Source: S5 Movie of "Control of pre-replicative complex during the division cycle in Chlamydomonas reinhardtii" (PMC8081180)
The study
The authors use temperature-sensitive mutants and fluorescently tagged replication proteins to study DNA replication control in the single-celled green alga Chlamydomonas, which divides by multiple fission: a long G1, then several rapid rounds of division inside the mother cell wall.

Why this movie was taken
It is a comparison for the movies of the replication protein MCM4-Venus. The cell expresses Ble-GFP, a bleomycin-resistance protein fused to GFP that is not a replication protein and is used as a nuclear-localized reporter. No cell cycle mutation is named for this movie. By the general time-lapse method, cells arrested in G1 by nitrogen deprivation were placed on agarose pads and imaged at 33°C with a 63X objective. Left panel: greyscale, apparently transmitted light. Right panel: green, presumably Ble-GFP; red/magenta, presumably chloroplast autofluorescence as in the MCM4-Venus images; the blue is not explained. The MCM4-Venus movies used 3 min per frame; the interval here is not stated separately. No clock or scale bar is visible.

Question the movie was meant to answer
Where is the Ble-GFP signal, and does its distribution or total amount change over the division cycles?

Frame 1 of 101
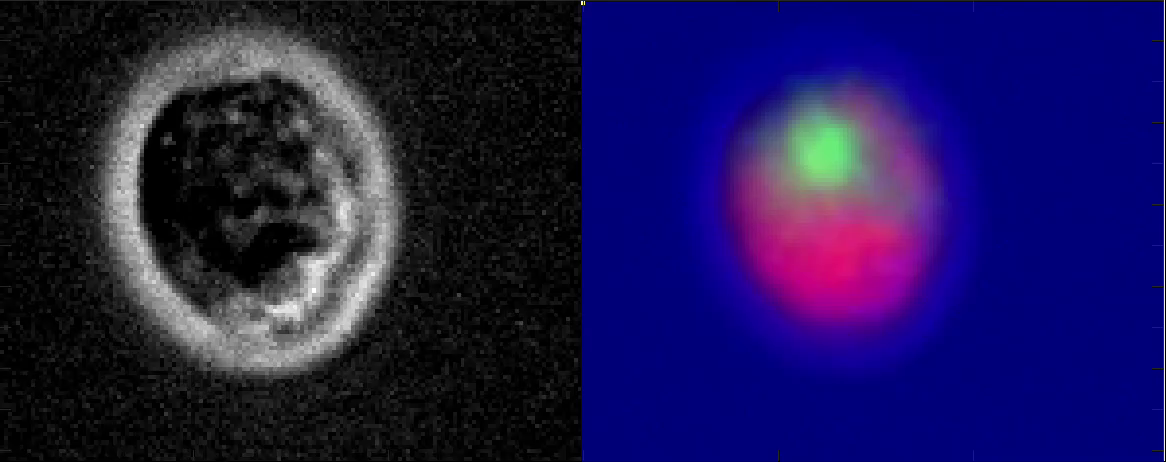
This is a single Chlamydomonas cell, probably in G1, with one nucleus and a large cup-shaped chloroplast inside its wall. Ble-GFP is concentrated in one compact body, consistent with the nucleus, lying in the hollow of the cup. Chlorophyll autofluorescence is strongest in the thick base of the cup and weaker along its arms, which flank the nucleus. No cleavage furrow or second nuclear signal is visible, so division has not visibly begun, although DNA replication could not be seen here.

Chlamydomonas normally grows many-fold during a long G1, then runs through rapid rounds of DNA replication, mitosis and cytokinesis within the mother wall before the daughters hatch. The replication helicase subunit MCM4 is known from this study to accumulate around division and to leave the nucleus briefly at each mitosis. Ble-GFP has no replication role, so it tests whether such changes are specific to MCM4 or befall any nuclear protein when the nucleus divides. Its presence before any visible division suggests its expression is not confined to the division phase. The fainter signal around the nucleus may be cytoplasmic Ble-GFP, out-of-focus light or autofluorescence, and this frame cannot separate them.

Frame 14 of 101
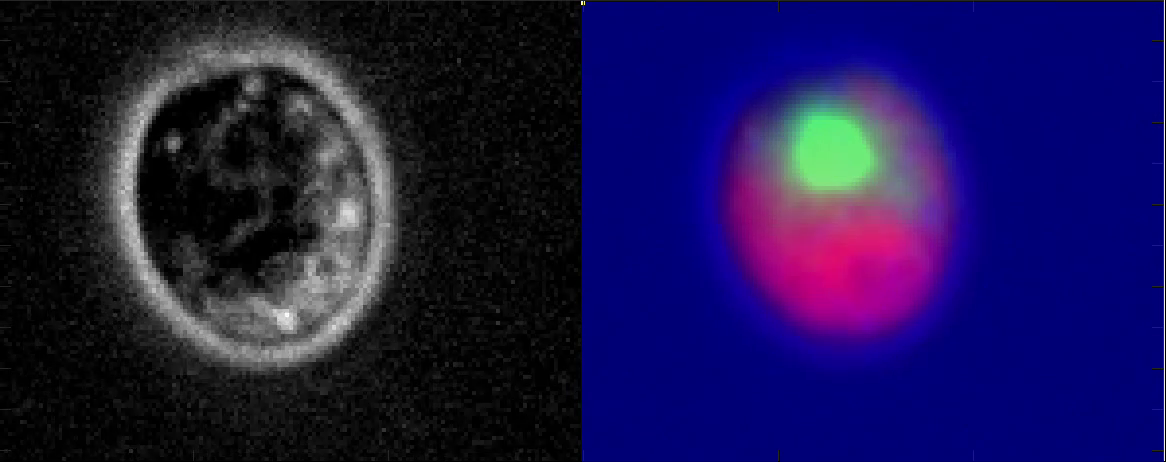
The cell is still in its growth phase, probably G1, and is accumulating Ble-GFP in its single nucleus. The nuclear signal brightens and broadens step by step, while the chloroplast base and arms stay in place around it and the cell body becomes only slightly larger. No furrow or second nucleus appears, so this rise comes before any visible division.

The simplest explanation is that new Ble-GFP is made and retained in the nucleus faster than it is lost, perhaps as cells released from nitrogen starvation resume protein synthesis. The nucleus may also be enlarging with the cell, but its display now looks saturated, so its apparent size overstates any growth and later increases could be hidden. The cell outline also sharpens, so a focus shift may contribute. Either way, a rising nuclear signal alone cannot be read as DNA replication, since this reporter has no role in it.

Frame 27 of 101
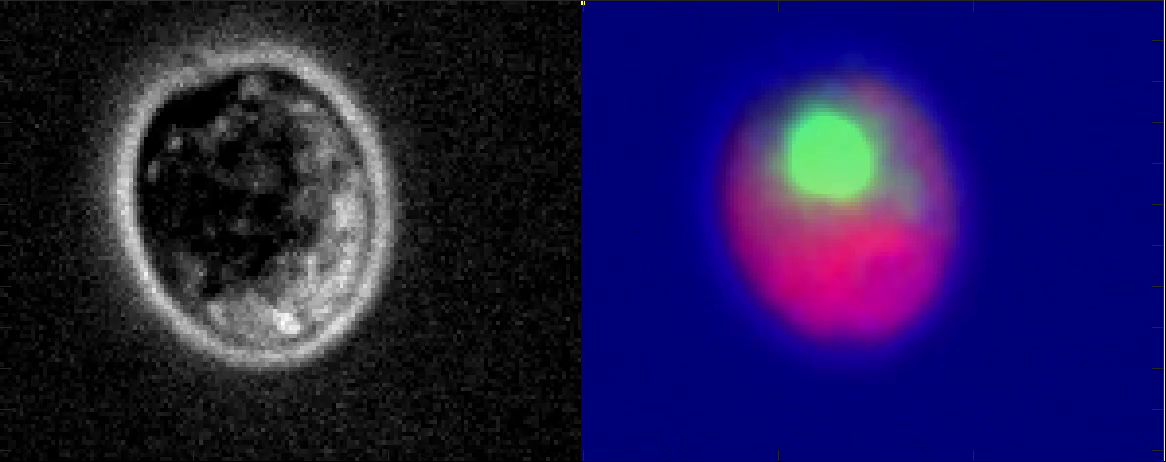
The cell remains undivided, probably still in G1, with Ble-GFP held in its single nucleus in the chloroplast cup. The nuclear signal narrows midway and then recovers to a slightly broader, rounder disc, while the cell outline barely changes. Because the wall blurs at the moment of the dip, a focus shift explains it better than loss of Ble-GFP from the nucleus. The final broadening fits continued slow accumulation or nuclear growth, but it is small and the saturated display cannot separate these.

The granular texture along one chloroplast arm becomes more pronounced and the small bright bodies near it shift, which could reflect starch or organelle rearrangement as well as focus. Neither is a sign of division: the chloroplast is still a single cup and no furrow is visible. This stretch therefore extends the pre-division baseline, with Ble-GFP staying nuclear, against which any mitotic redistribution can be judged.

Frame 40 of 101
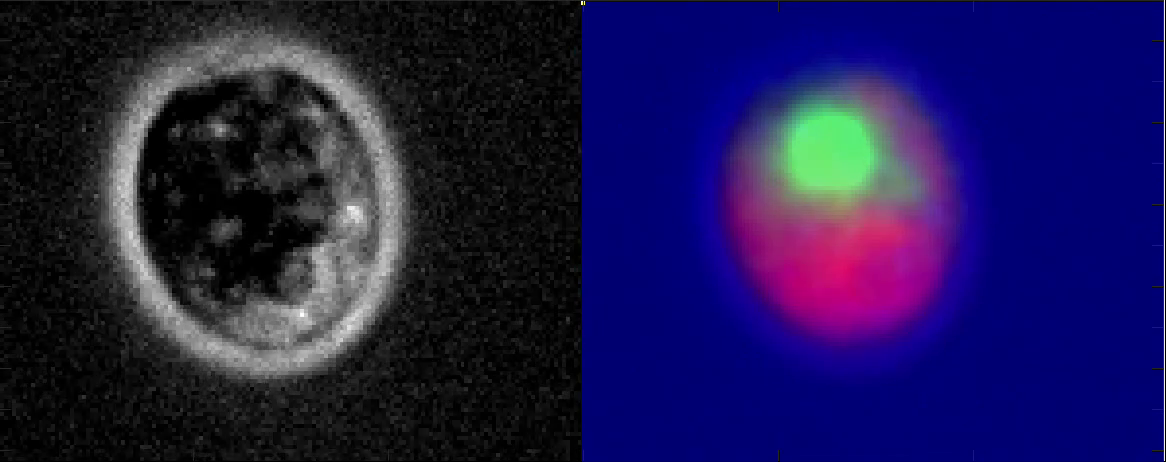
The cell is still undivided, probably in late G1, and its single nucleus retains and slowly accumulates Ble-GFP. The nuclear disc flickers in width as focus varies, but averaged over several frames it broadens slightly, and summed Ble-GFP rises by about a tenth. The unsaturated signal around the nucleus rises as well, while chlorophyll stays level, so the earlier accumulation has probably continued at a similar pace. With no spread of Ble-GFP through the cell, nothing here suggests that the nucleus has entered mitosis.

The chloroplast remains one cup. A rounded body at the inner edge of its base, faintly recognisable before, becomes more distinct and persists. Its position best fits the pyrenoid, the Rubisco-rich carbon-fixing compartment normally found there. With no marker, and the wall blurring as focus drifts, a vacuole pressed against the chloroplast is not excluded. Faint signal beside the nucleus becomes a little clearer along one arm, perhaps because cytoplasm there is in better view. It is too weak to count as nuclear export.

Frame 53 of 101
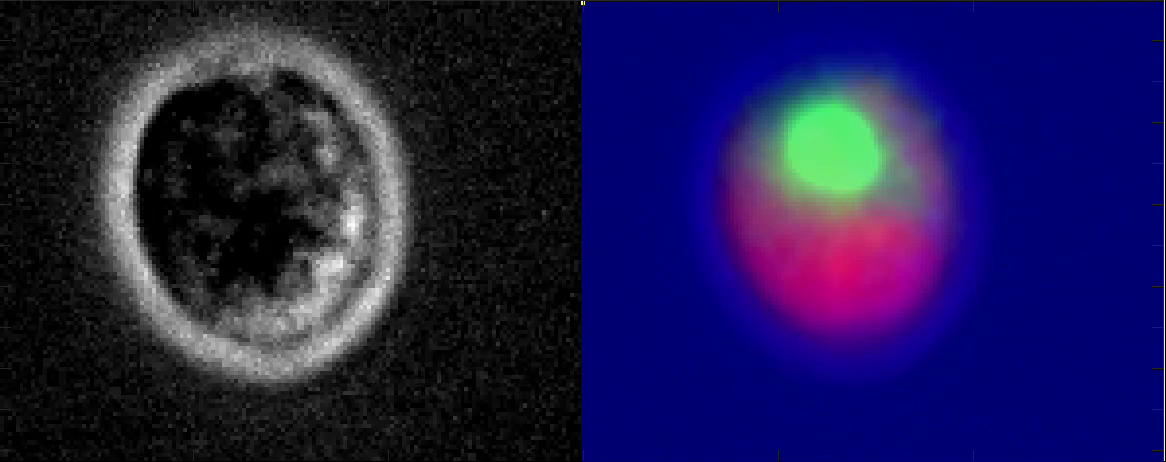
The cell is still in its pre-division phase, probably late G1, and its single nucleus keeps Ble-GFP concentrated in the chloroplast cup. The nuclear disc broadens slightly early in this stretch and then holds that width, varying between round and slightly oval. Continued Ble-GFP accumulation or modest nuclear growth would both fit, but a saturated display also makes a brighter nucleus look wider. The oval shape is too slight and changeable to indicate a spindle or nuclear division, and Ble-GFP does not spread into the cytoplasm as it might if the nucleus lost its retention at mitosis.

The chloroplast remains one undivided cup, with no furrow. The rounded body at its inner edge stays recognisable for most of the interval, then fades as the wall blurs. Loss of focus explains this at least as well as disassembly, so its identity as pyrenoid or vacuole remains open.

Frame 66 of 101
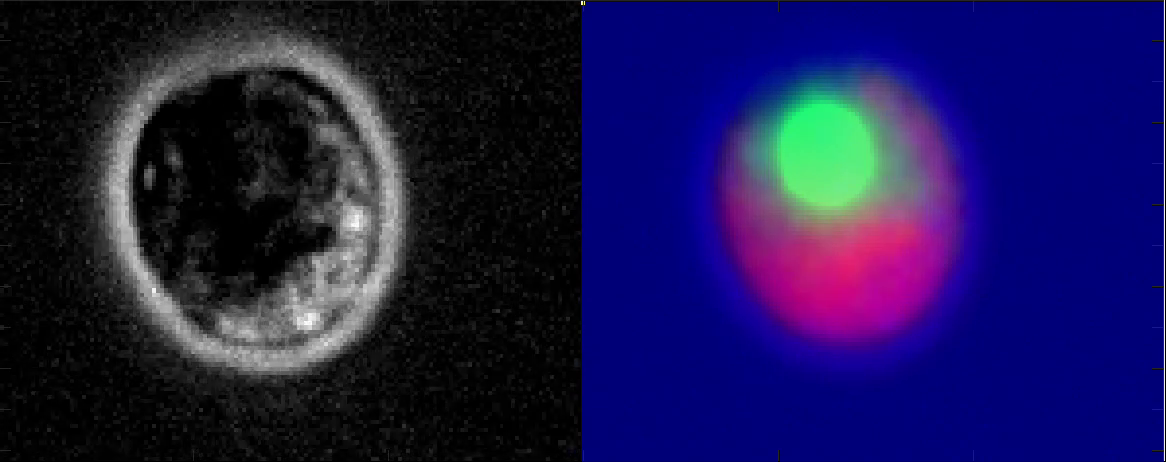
The cell is still undivided and its one nucleus keeps Ble-GFP, so late G1 remains the likeliest stage. The nuclear disc broadens early in the interval, then holds, ending slightly taller and more sharply rounded. This fits slow Ble-GFP accumulation or modest nuclear growth, but saturation and focus still prevent a choice. A nucleus in mitosis might be expected to elongate, split or lose its Ble-GFP, and this one does none of these.

The overlap between nucleus and chloroplast changes more. Chlorophyll signal fades from the side of the nucleus facing the open end of the cup but persists on the side toward the base. The chloroplast may be thinning or drawing back there, or the cell may have tilted slightly. The nucleus does not move steadily toward the cell surface, and the chloroplast stays a single cup with no furrow. This is therefore not yet evidence of preparation for division.

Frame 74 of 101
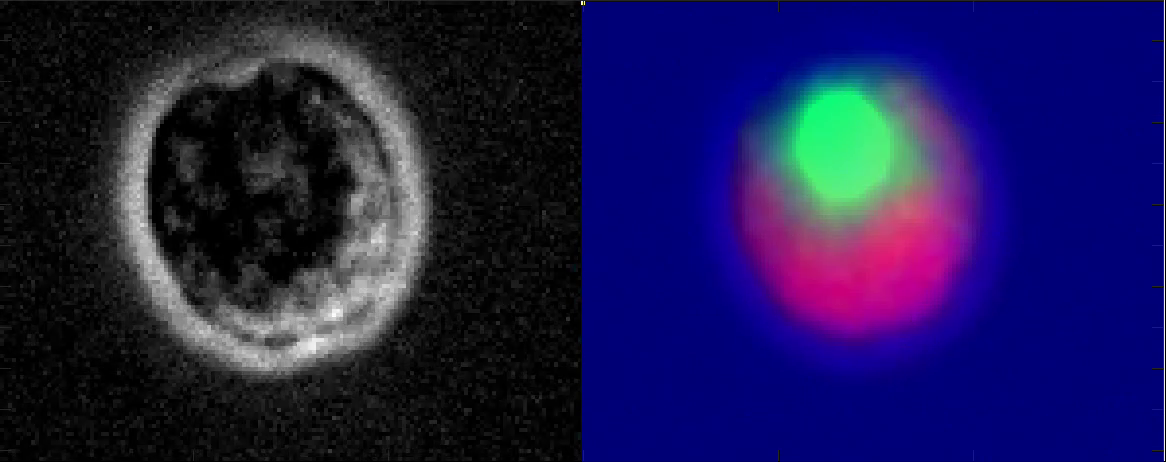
The cell may now be preparing to divide: its single nucleus shifts slightly toward the open end of the chloroplast cup in the last few frames, by about 2% of the cell's length once displacement of the whole cell is allowed for. The chloroplast's inner edge becomes more concave beneath it. In Chlamydomonas, the nucleus is known to move toward the basal-body pole before mitosis, and this small shift could be its beginning. A shallow indentation also becomes clearer at the cell margin near the nucleus late in the interval. It could be an incipient furrow, but a vacuole or the small rounded bodies beneath that margin could also deform the outline.

Ble-GFP stays concentrated in one nucleus, which becomes less regular and briefly tapers toward the chloroplast base. The diffuse signal around it stays about level overall, with only a slight gain on the chloroplast side, so the nucleus is still retaining its Ble-GFP and no leak into the cytoplasm is evident. No divided nucleus or complete furrow is visible, so mitosis has not visibly begun.

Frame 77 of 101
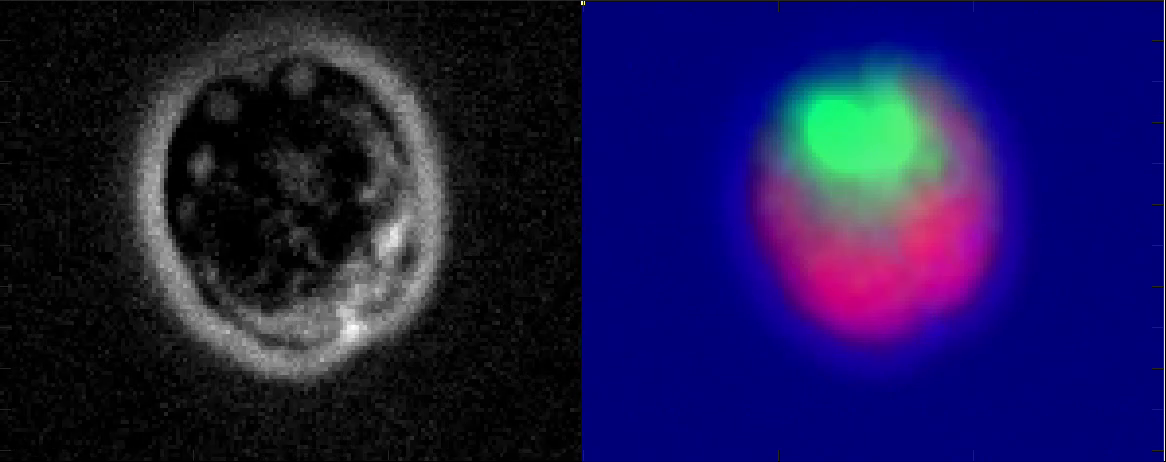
The cell has very probably completed its first mitosis. The nucleus first jumped closer to the open end of the chloroplast cup as a single compact disc, by a further 4–5% of the cell's length. One frame later Ble-GFP spread abruptly through the surrounding cytoplasm, leaving only a faint central focus, and in the next frame it re-concentrated into two touching lobes at that pole, most likely sister nuclei. Loss of focus alone would not explain one disc returning as two lobes. The spindle in Chlamydomonas is known to last only about 3–4 minutes at 33°C (PMC9448001), so a one-frame dispersal would fit a 3-minute interval.

Chlamydomonas mitosis is known to be semi-closed, with openings at the spindle poles, so Ble-GFP probably escaped through a leaky envelope or when nuclear import paused, then was re-imported. The dispersed signal adds up to about as much as was displayed just before and after. With such rapid return, this favours redistribution over destruction and resynthesis, although the saturated nuclei could hide some change. A protein with no replication role can therefore disperse briefly at mitosis, so such dispersal need not be specific to MCM4.

Cleavage is also starting. A notch appears in the margin opposite the nuclei and dents the chloroplast base, which is still largely one mass. In Chlamydomonas the first furrow is known to begin on one side of the cell and then extend around it (PMC3273483). The earlier indentation near the nucleus flattens around mitosis and is only faint now, so whether it marked an early furrow remains open.

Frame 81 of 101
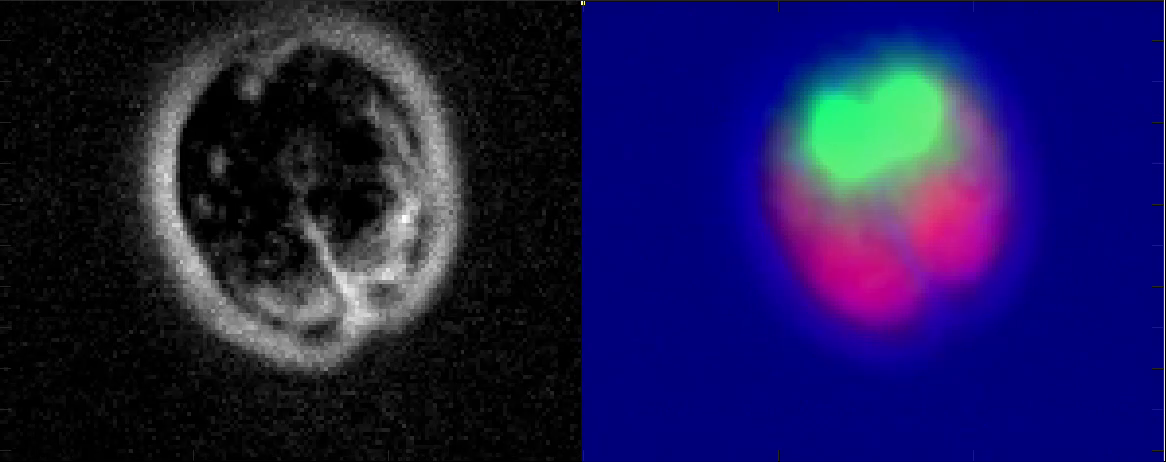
The cell is now in cytokinesis: a furrow is partitioning the cytoplasm and cutting the chloroplast in two. A boundary appears just below the paired nuclei, then extends and sharpens toward the chloroplast base until it meets a notch in the margin there. Over the same frames, the chloroplast base separates into two lobes along that line. Chlamydomonas furrows are known to start near the basal bodies and advance with microtubules and, normally, actin, but neither is labelled here, and focus may hide the furrow's upper part.

The two Ble-GFP lobes blur together briefly, then become distinct again and slightly farther apart. The furrow runs roughly perpendicular to the line joining them and between them, which strengthens their reading as sister nuclei, each assigned to one daughter. Ble-GFP stays nuclear and the haze toward the chloroplast weakens, probably as re-import finishes. Cytokinesis therefore proceeds without a second dispersal, tying the earlier one to mitosis itself. Complete separation of the daughters is not yet evident.

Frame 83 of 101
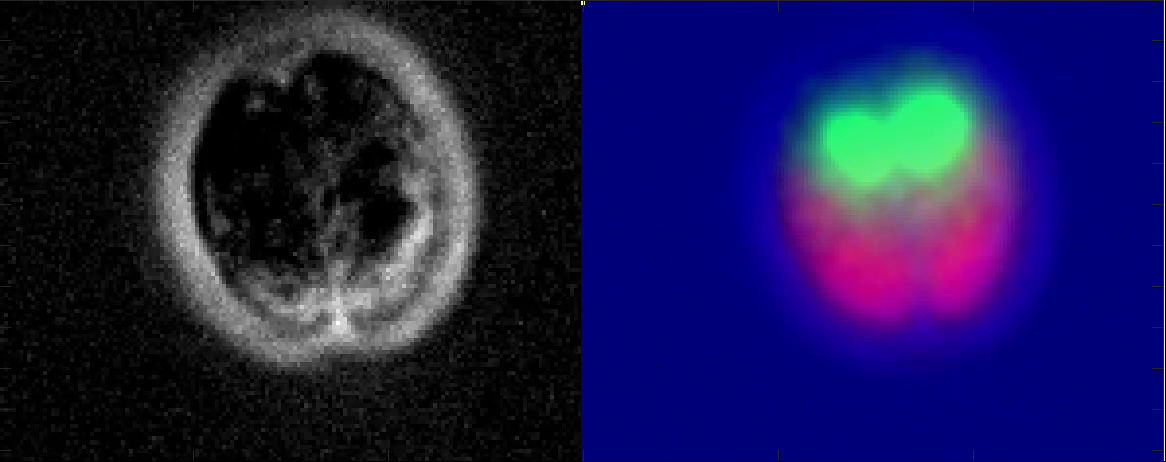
The cell is still in cytokinesis, and its two halves appear to be turning together inside the mother wall. The division plane swings so that its basal notch sits more centrally, the chloroplast lobes look more equal, and the line joining the sister nuclei tilts slightly the same way. Such shared movement suggests rotation or tilt of the dividing cell rather than a furrow changing course.

A notch between the nuclei at the opposite margin becomes clearer, in line with the basal notch. Both ends of the cleavage plane are therefore now indented, which supports a furrow passing between the nuclei. Its middle fades and the chloroplast gap looks shallower, more probably because the tilted plane is now out of focus than because the furrow regressed.

Ble-GFP stays in both nuclei, which end about an eighth farther apart and more clearly resolved. They may be moving away from the furrow, or the turning may bring the line between them more nearly into the plane of view. No second dispersal occurs, so no further mitosis is evident, and full daughter separation remains unproven.

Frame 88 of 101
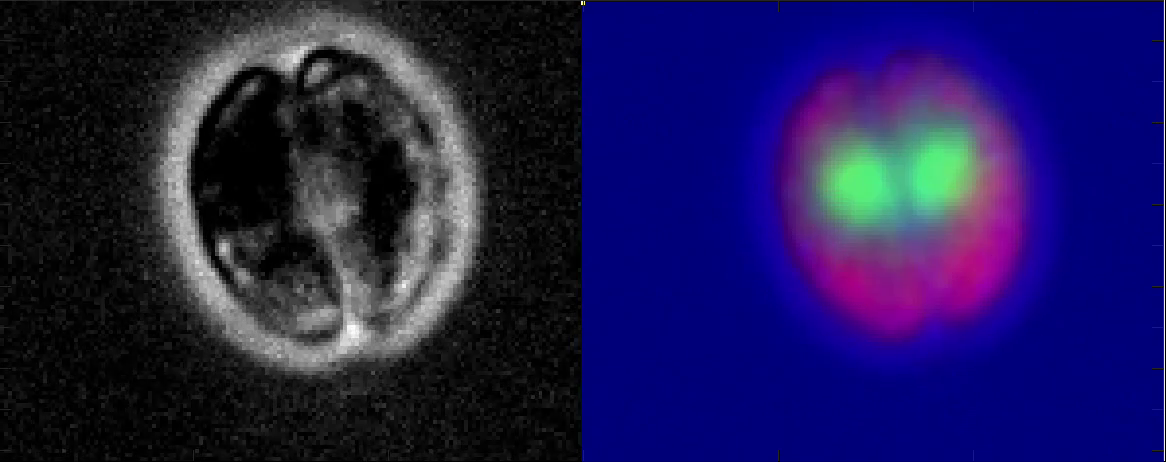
The two daughters are now more clearly partitioned, each with its own nucleus and chloroplast lobe. The notch at the former nuclear pole deepens between two rounded daughter ends, and a boundary runs inward from the basal notch. Granular material obscures its middle, so complete separation remains likely but unproven.

The sister nuclei move from that pole toward mid-cell, mostly within the first two frames, and a gap opens between their Ble-GFP signals. Chlorophyll appears beyond them over the same frames. The whole pair rolling inside the wall, so that the nuclei are seen more face-on, would explain both changes at once and fits the earlier turning. Nuclei moving inward while chloroplast arms extend around them is also possible. The Chlamydomonas protoplast is known to turn by 90 degrees within its wall before the first division (PMC3273483), so it can move inside the wall, though that turn comes at an earlier stage.

Both nuclear signals then shrink gradually, perhaps through changed focus, bleaching or modest Ble-GFP loss. Neither disperses abruptly, so a second mitosis is not evident.

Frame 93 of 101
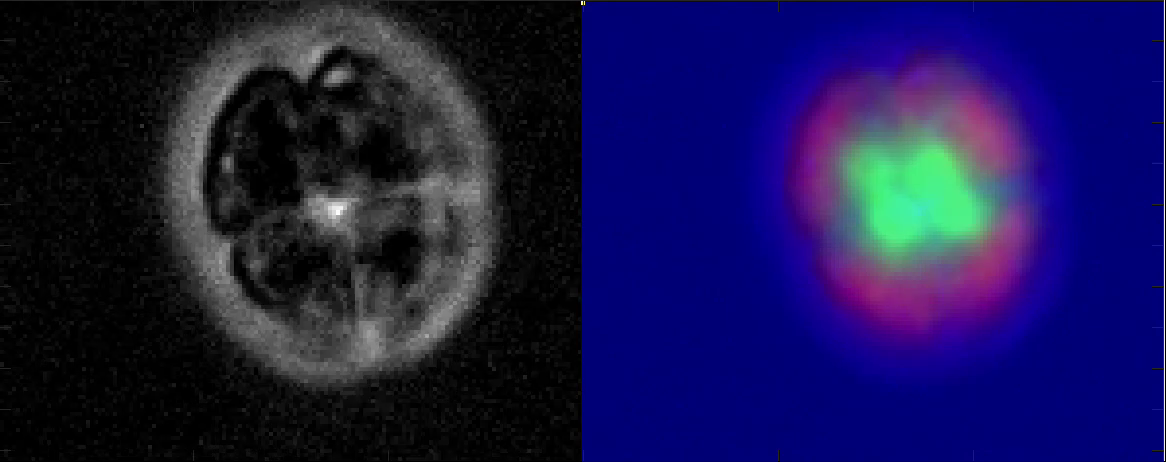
Both daughters have gone through a second mitosis and are now cleaving, making a cluster of four. Ble-GFP leaves the two nuclei abruptly and fills the central cytoplasm for about two frames, then returns as four foci that brighten over the next two. The wall stays recognisable throughout, so focus cannot explain two nuclei becoming four. This repeats the first dispersal and strengthens its link to mitosis: Ble-GFP probably escapes through an opened or leaky envelope and is re-imported afterwards. While dispersed, the reporter is below saturation and adds up to about as much as the displayed nuclear signal just before. It has therefore moved rather than been destroyed, as far as this single plane shows.

The two daughters divide nearly in step. Both nuclei lose their compact Ble-GFP in the same frame, and a slightly brighter patch that lingers in one could be incomplete dispersal or depth. One daughter shows a margin notch and a boundary reaching the centre one frame before its sister's boundary is clear, so any lag is about one frame. Spindles in sister cells are known to form almost simultaneously (PMC9448001), and different focus of the two furrows could also give this. The new planes run roughly perpendicular to the first, and the four nuclei cluster near their intersection. Complete separation is not shown, and blurring softens the last frame.

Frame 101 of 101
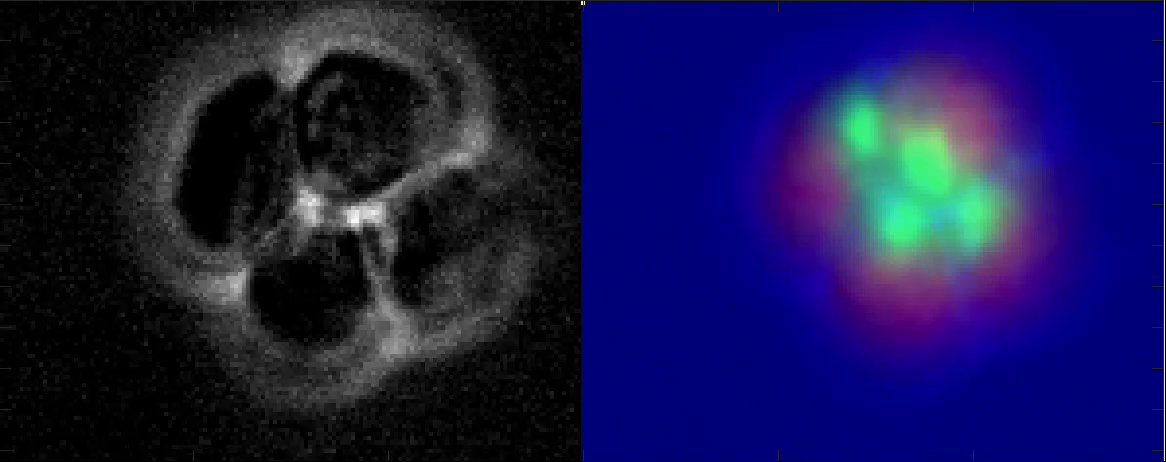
The four daughters are completing cytokinesis and becoming distinct, rounded cells. Their boundaries sharpen into continuous clefts meeting near the centre, and by the end the line between two daughters looks doubled, as if a gap has opened between separate surfaces. Separation is now very likely, though fine cytoplasmic bridges would not be resolved.

In the last few frames the smooth common outline becomes lobed around each daughter. The mother wall may be loosening or stretching as they round up or shift, but focus changes too and no daughter hatches.

Ble-GFP stays in four nuclei with no further dispersal, so no third mitosis is evident. One nucleus moves quickly away from the centre along its cell's inner edge, while the other three stay near the junction; nuclear migration or that cell turning could explain this. The nuclei look softer and dimmer at the end, but summed Ble-GFP hardly changes, so defocus explains this better than protein loss. Across the movie, Ble-GFP is nuclear except for two brief mitotic dispersals, and neither comes with a visible fall in its total.

